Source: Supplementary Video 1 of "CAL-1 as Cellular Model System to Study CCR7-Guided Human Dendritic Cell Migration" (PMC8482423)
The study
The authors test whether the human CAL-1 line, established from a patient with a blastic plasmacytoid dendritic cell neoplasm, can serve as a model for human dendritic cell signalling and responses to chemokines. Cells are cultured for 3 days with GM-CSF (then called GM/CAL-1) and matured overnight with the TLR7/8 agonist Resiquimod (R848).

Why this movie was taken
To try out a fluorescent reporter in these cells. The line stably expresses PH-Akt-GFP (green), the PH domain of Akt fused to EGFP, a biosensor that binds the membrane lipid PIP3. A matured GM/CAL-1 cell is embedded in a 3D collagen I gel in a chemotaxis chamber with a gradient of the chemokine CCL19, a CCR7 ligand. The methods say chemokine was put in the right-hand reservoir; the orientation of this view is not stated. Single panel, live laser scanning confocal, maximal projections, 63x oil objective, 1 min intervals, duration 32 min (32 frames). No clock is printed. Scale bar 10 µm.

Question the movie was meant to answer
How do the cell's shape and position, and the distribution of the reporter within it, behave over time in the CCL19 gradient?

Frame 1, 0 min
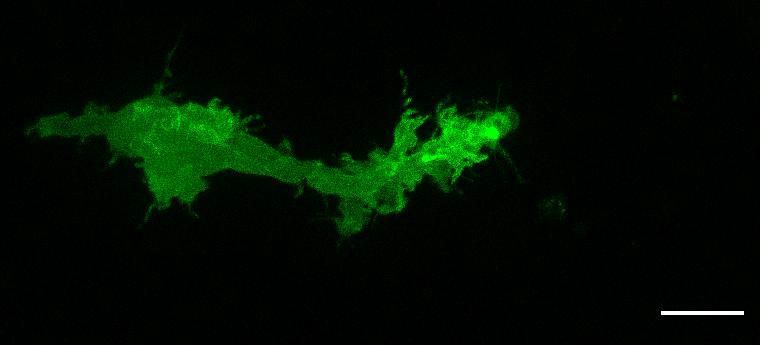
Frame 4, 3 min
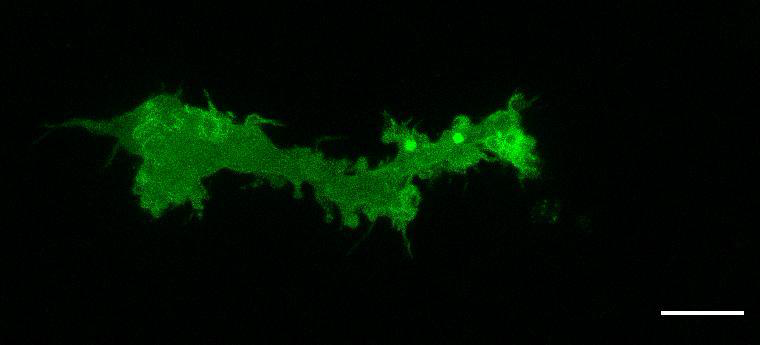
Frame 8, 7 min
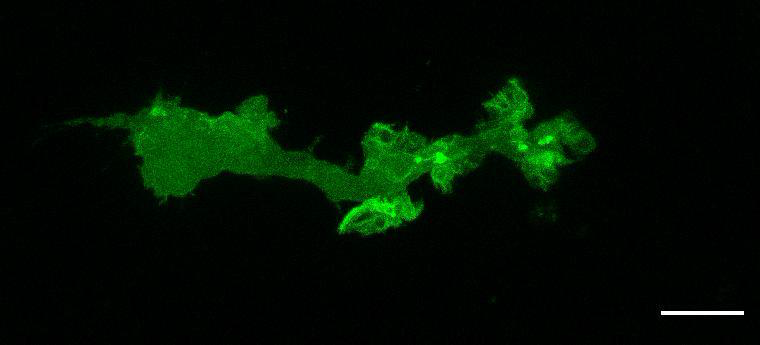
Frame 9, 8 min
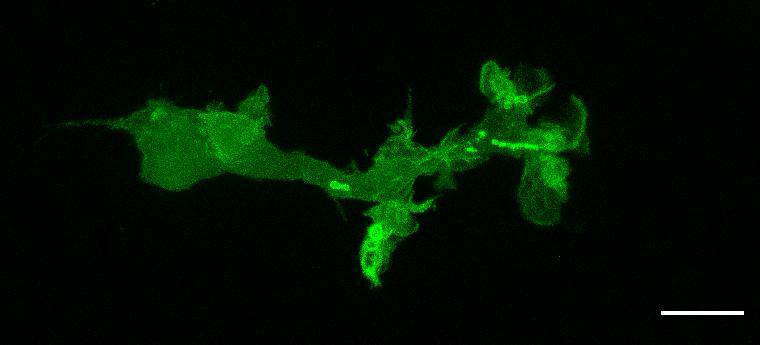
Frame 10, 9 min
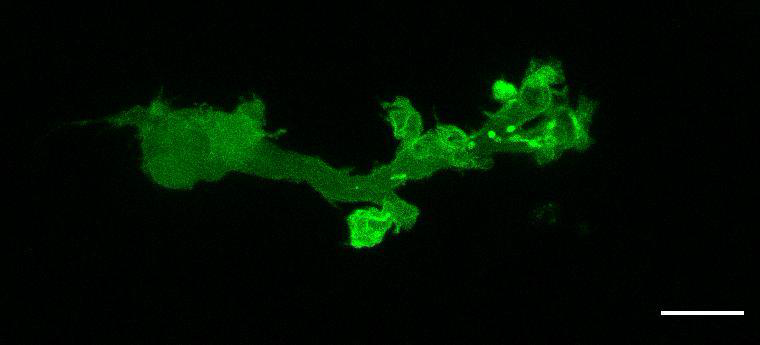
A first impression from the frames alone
Surface quiescence spreads from rear to front before the body is hauled. Seen: at 0-3 min the body, neck and arm all carry spikes and ruffles. The body and neck smooth by about 8-11 min, the proximal arm is mostly smooth by about 14, the mid-arm by 17-19 and the tip by 25-26. The boundary thus moves the length of the cell in about 20 min, on the order of 2-3 µm/min. The notes record each step separately but not as a single ordered progression. Inference: ruffling may be progressively confined to the front by rising membrane tension, spreading RhoA/myosin activity or competition for limited Rac or membrane, and the cell hauls once the last ruffling zone is extinguished. Simple light damage would more naturally stop ruffling everywhere at about the same time, although a less sensitive front could mimic this.

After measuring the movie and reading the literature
Ruffling stops on cell body before the arm
In the one dendritic-like cell filmed, surface ruffling stopped on the body several minutes before it stopped on the long front arm and its tip, in uneven blocks rather than a steady wave; of the body's two forward moves, one came while the tip was still ruffling and one after it went quiet.

What could not be tested comes first. There is one cell and one movie, no light control, and no reporter of tension, Rac, Rho or myosin, so the proposed causes are untested. Two parts of the finding came out against it: a steady wave, and hauling only after the last ruffle.

The cell begins with spikes and ruffles over its body, neck and arm and ends nearly smooth. Edge roughness falls significantly in 13 of 16 bins, at 3-11 min on body and neck and mostly at 15-20 min along the arm. Repeating this with four segmentation thresholds and three smoothing lengths kept a positive order in 12 of 12 settings, significant in 10, although neighbouring bins are not independent. The tip's edge kept moving until 23 min and was quiet from 24 min, with a separate-looking ruffle to 25 min. Artificially dimming early frames left roughness almost unchanged, so bleaching does not create the order.

While the body quietened, edge movement per micrometre of arm rose about three- to five-fold, peaking at 8-9 min. A uniform fade cannot do that; activity shifted forward.

Against a wave, two time blocks fit better than a line in 9 of 12 settings, one body bin fails to quieten in 8 and one arm bin quietens early in 10. The border moves at 2-3 µm/min only for six minutes. Against strict hauling, the body made two moves: about 5-7 µm at 17-19 min while the tip ruffled, and 16 µm at 26-32 min after it stopped. Thus 1 of 2 fits. Small spikes also return near the body at 27-30 min. Haze near the tip means that its final silence may partly reflect material leaving the imaged depth.

The best account, inferred, is ordinary polarisation followed by a rest-and-haul phase. The paper shows PH-Akt at the front in Figure 5 but no timing; one body in Figure 4B looks uneven despite a long arm, so a quiet body may not be a fixed stage. Nearest known work is the alternation of front macropinocytosis and fast locomotion in immature dendritic cells (PMC4491822); tension as a long-range inhibitor is known in neutrophils (PMC4900667). What remains new is the body, arm, tip timing in one cell. Light damage stays open at about 30%. The deciding test is roughness maps from many cells, with imaging started at different times and at lower light.

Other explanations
1) Light dose or deterioration, alone or combined with polarisation (about 30%). For: exposure every minute, GFP falls about 36%, every region ends quieter, tip PIP3 contrast falls from about 2-3 to 0.9, no unlit control; blue light changes PC3 cell motility (PMC8718804). Against: arm activity peaks at 8-9 min, the tip lasts to 23-25 min, and the body later moves at up to 5.3 µm/min and re-forms small spikes. A less sensitive front is not excluded.
2) Tip ruffles leaving the imaged volume, for the last step only (about 10%). For: haze and separate-looking ruffle. Against: the front bulb stays visible and smooth from 26 to 32 min. Cannot explain body and arm steps.
3) Bleaching or threshold artefact (<3%): degradation control negative, order kept at 4 thresholds.
4) A true travelling inhibitory wave from the rear (about 5%): coarse order fits; blocks, exceptions and later re-roughening argue against.

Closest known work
Nearest opened: PMC4491822 (Chabaud 2015, passages): immature mouse DCs in microchannels alternate slow phases of front macropinocytosis with fast phases, through myosin IIA at front or rear. Same: front membrane uptake activity and fast movement separated in time. Differs: immature mouse cells, microchannels, no PIP3 map; the passages read give no order of edge quieting along the cell. Left as new: only the body-then-arm-then-tip timing with a transient arm increase, in one cell.
PMC4900667 (opened, passages): neutrophil membrane tension is a long-range inhibitor of protrusion elsewhere. Same idea; no ordered shutdown along a long arm in the passages read.
PMC8718804 (opened): blue light changes motility; no ordered loss of ruffles in the parts read.
Abstract only, not opened: PMC13279283 (Rac/Rho mutual activation), PMC6474329 (myosin II in mature DCs), PMC10212538 (macropinocytosis versus migration), PMC8355319 (PI3K-rich ruffles forming macropinosomes).
Nine title/abstract searches found no paper describing this exact order.

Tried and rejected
XOR quiet-time ordering: unreliable, rho flips sign with cut-off. Dimming as cause: rejected by degrading early frames. Segmentation choice as cause: order kept in 12 of 12 settings, p<0.05 in 10. Arm rise as an effect of more arm being present: rejected, rise persists per occupied µm. Uniform decline: rejected, arm rose as body fell. Constant-speed wave: not supported. Strict 'haul after last ruffle': 1 of 2 moves. Corrected from my first version: the early body move is about 5-7 µm over 17-19 min, not about 4, and the arm rise is about 3-5 fold when normalised for length, not up to six-fold.

